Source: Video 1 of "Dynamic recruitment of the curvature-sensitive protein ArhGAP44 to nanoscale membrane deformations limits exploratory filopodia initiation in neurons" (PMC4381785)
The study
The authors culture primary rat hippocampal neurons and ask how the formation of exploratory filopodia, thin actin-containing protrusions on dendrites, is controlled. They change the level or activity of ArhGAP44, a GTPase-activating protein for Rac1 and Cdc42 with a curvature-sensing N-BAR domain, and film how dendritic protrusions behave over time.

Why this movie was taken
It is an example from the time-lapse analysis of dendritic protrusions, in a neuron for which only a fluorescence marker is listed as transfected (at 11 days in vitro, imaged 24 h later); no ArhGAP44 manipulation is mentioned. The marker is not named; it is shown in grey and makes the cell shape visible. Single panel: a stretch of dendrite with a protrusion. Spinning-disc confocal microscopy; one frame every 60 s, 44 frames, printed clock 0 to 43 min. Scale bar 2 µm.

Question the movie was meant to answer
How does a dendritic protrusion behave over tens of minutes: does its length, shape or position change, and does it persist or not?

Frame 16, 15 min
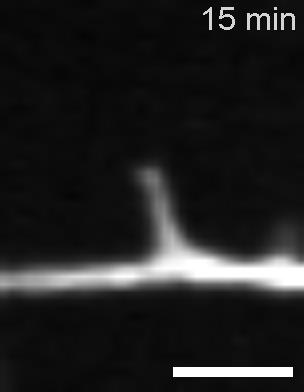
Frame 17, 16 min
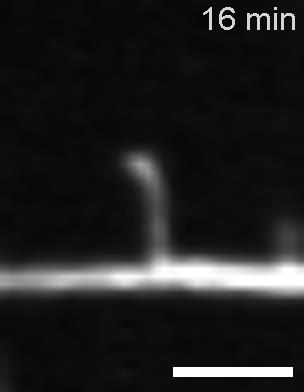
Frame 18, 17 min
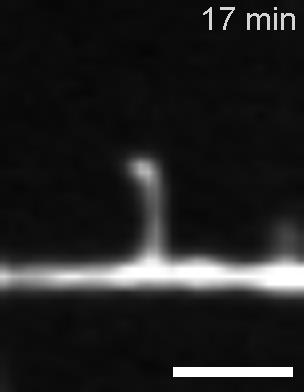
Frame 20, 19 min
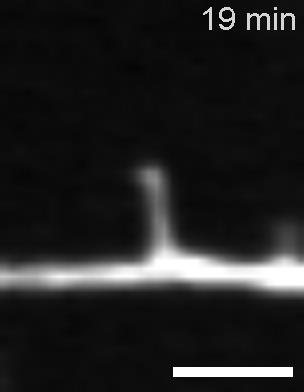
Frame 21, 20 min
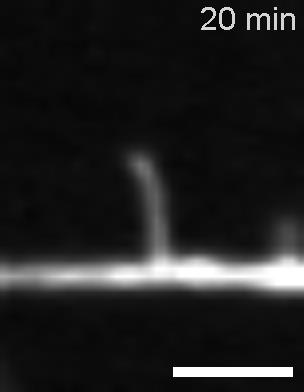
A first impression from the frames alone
Brief, repeated shortening in which tip and dendritic shaft move toward each other and then recover. Seen: at 15, 19, 27, 30 and 32 min the tip comes back, the root rises into an outward cone, and the dendrite's far side beneath it draws in. Most of this is reversed one frame later. The second protrusion does not move in the same way. Inference: the sign of the root deformation matters. Machinery inside the dendrite reeling the shaft in should flatten or dimple the root. An outward cone with an arched dendrite instead suggests contraction within the protrusion, loading the dendritic cortex outward. If so, one filopodium can bend its parent dendrite. Alternatives: branched actin swelling the root while the tip disassembles, an unlabelled neighbouring process displacing the dendrite, or local tilt in z. Filopodial traction is established elsewhere; the visible, reversible dendrite bending is the part worth a second look.

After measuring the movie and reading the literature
Stable filopodium briefly shortens while its dendrite bows
In one movie of one nerve cell, a thin protrusion published as an example of a stable one shortened by 0.1-0.2 µm five times, usually for a single one-minute frame, and in four of those five frames the branch beneath it bowed slightly toward it; what pulls on what was not tested.

The cause is untested: this movie has one label, no depth and one frame per minute, so the experiments that would show which part pulls cannot be done on it. What follows is one protrusion on one cell.

The authors show it as an example of a stable protrusion, and their figure covers only the first six minutes. It does persist for 43 minutes. At 15, 19, 27, 30 and 32 min, however, its tip steps back 0.10-0.22 µm, well beyond its usual jitter, and the root rises into a cone. In four of the five frames the far side of the dendrite also shifts toward the protrusion more than in any other frame, measured against both ends of the dendrite. Ranking all 44 frames by bow alone picks the same four, and the result survives removing the largest event. Beside the cone both edges move together, so the shaft is displaced rather than merely swollen.

Several measurements go against a simple pulling story. There is no bow above noise at 30 min, and almost none in four smaller retreats. Outside the large events, tip and shaft are uncorrelated. The bow peaks at the neighbouring node, not under the root. After 32 min the cone lingers two minutes. At 15 min the whole right half lifts, and the second protrusion is too blurred to serve as a still control. All bows are probably less than one camera pixel.

Tip and shaft moving toward each other suggests tension between them (inference, about 40%). A free tip cannot bend a dendrite, though, and no anchor is visible. Contraction or remodelling of the node could draw both parts in; the paper places F-actin and active myosin at such nodes and finds some too brief for 60 s sampling. For the 15 min event, dimming of the distal shaft also allows tilt out of focus. The outward cone alone does not settle this.

None of five other movies shows it clearly. Video 9, the only testable one, gives mixed shifts over nine frames while its dendrite moves as a whole.

The source figures I viewed and passages I read do not report it. The nearest known result I opened is repeated load-and-release contraction in tubes pulled from axons. What remains as new is small: reversible bowing of a dendrite in time with its own persistent protrusion, in four events on one cell. Fast z-stacks with actin and neighbouring axons labelled would decide.

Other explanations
(1) Node remodelling or actomyosin contraction at the root draws in root, shaft and tip: about 28%. For: bow peak over the node; node merges into the cone; the paper reports F-actin and phospho-myosin in such patches and nodes too brief for 60 s sampling. Against: far edge moves too; root points outward; no actin or myosin signal in this movie. (2) Out-of-plane tilt or focus change: about 17%, strongest at 15 min (distal dimming about 25%, projected length down about 12%). Against: distal end not dimmed at 19, 27, 32 (ratios 1.0-1.24); tilt alone does not bow the shaft. Not excludable without z. (3) An unlabelled axon or glial process, or changing dendrite tension, moves both: about 12%. For: at 15 min the whole right half lifts. Against: tip moves opposite to the dendrite. (4) Display, codec or sub-pixel artefact for the small bows: about 3%. Against: same sign at four thresholds and with either reference.

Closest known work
Nearest opened: PMC13578904. Membrane tubes pulled from chick sensory axon shafts show repeated actin-dependent, myosin-II-independent load-and-fail contractions (mean wait about 30 s), and the paper cites load-and-fail cycles of filopodia. Same: repeated, quickly released shortening of a thin tube on a neurite. Differs: artificial tube held by a bead, axon; no bowing of the parent shaft in the passages read. Left as new: only the reversible bowing of a dendrite in time with its own persistent protrusion, 4 events, one cell. Others opened: PMC8960877, filopodia twist, bend, shorten and pull, no dendrite bowing in passages read; PMC9068697, growth-cone filopodia bend and kink; PMC13715708, extending filopodia deform presynaptic boutons; PMC3788765, dendritic filopodia contacts affect dendrite shape, no traction in passages read. Abstracts only: PMC2034605, filopodial force up to 3 pN; PMC5478281, axon shafts displaced by zippering; PMC9998662, EVL and dendritic filopodia motility.

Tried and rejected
Whole-frame drift (both-ends reference keeps the bow). Repeated or spliced frames (none). Root swelling alone (both edges translate beside the cone). Slow brightening shifting edges (holds at thresholds 30-150). Dependence on the 15 min frame alone (survives its removal). A graded tip-bow relation in ordinary frames: not found (rho 0.13, p 0.42), so the coupling rests on the few large events. Second protrusion as a control: rejected, out of focus and its base moves at 15 min. My earlier statement that Video 9 shows no bow at 1-2 and 3-4 min is withdrawn: the cleaner measure gives mixed same-direction shifts. Native pixel size from the image spectrum: failed, only the 8-px codec period appeared.

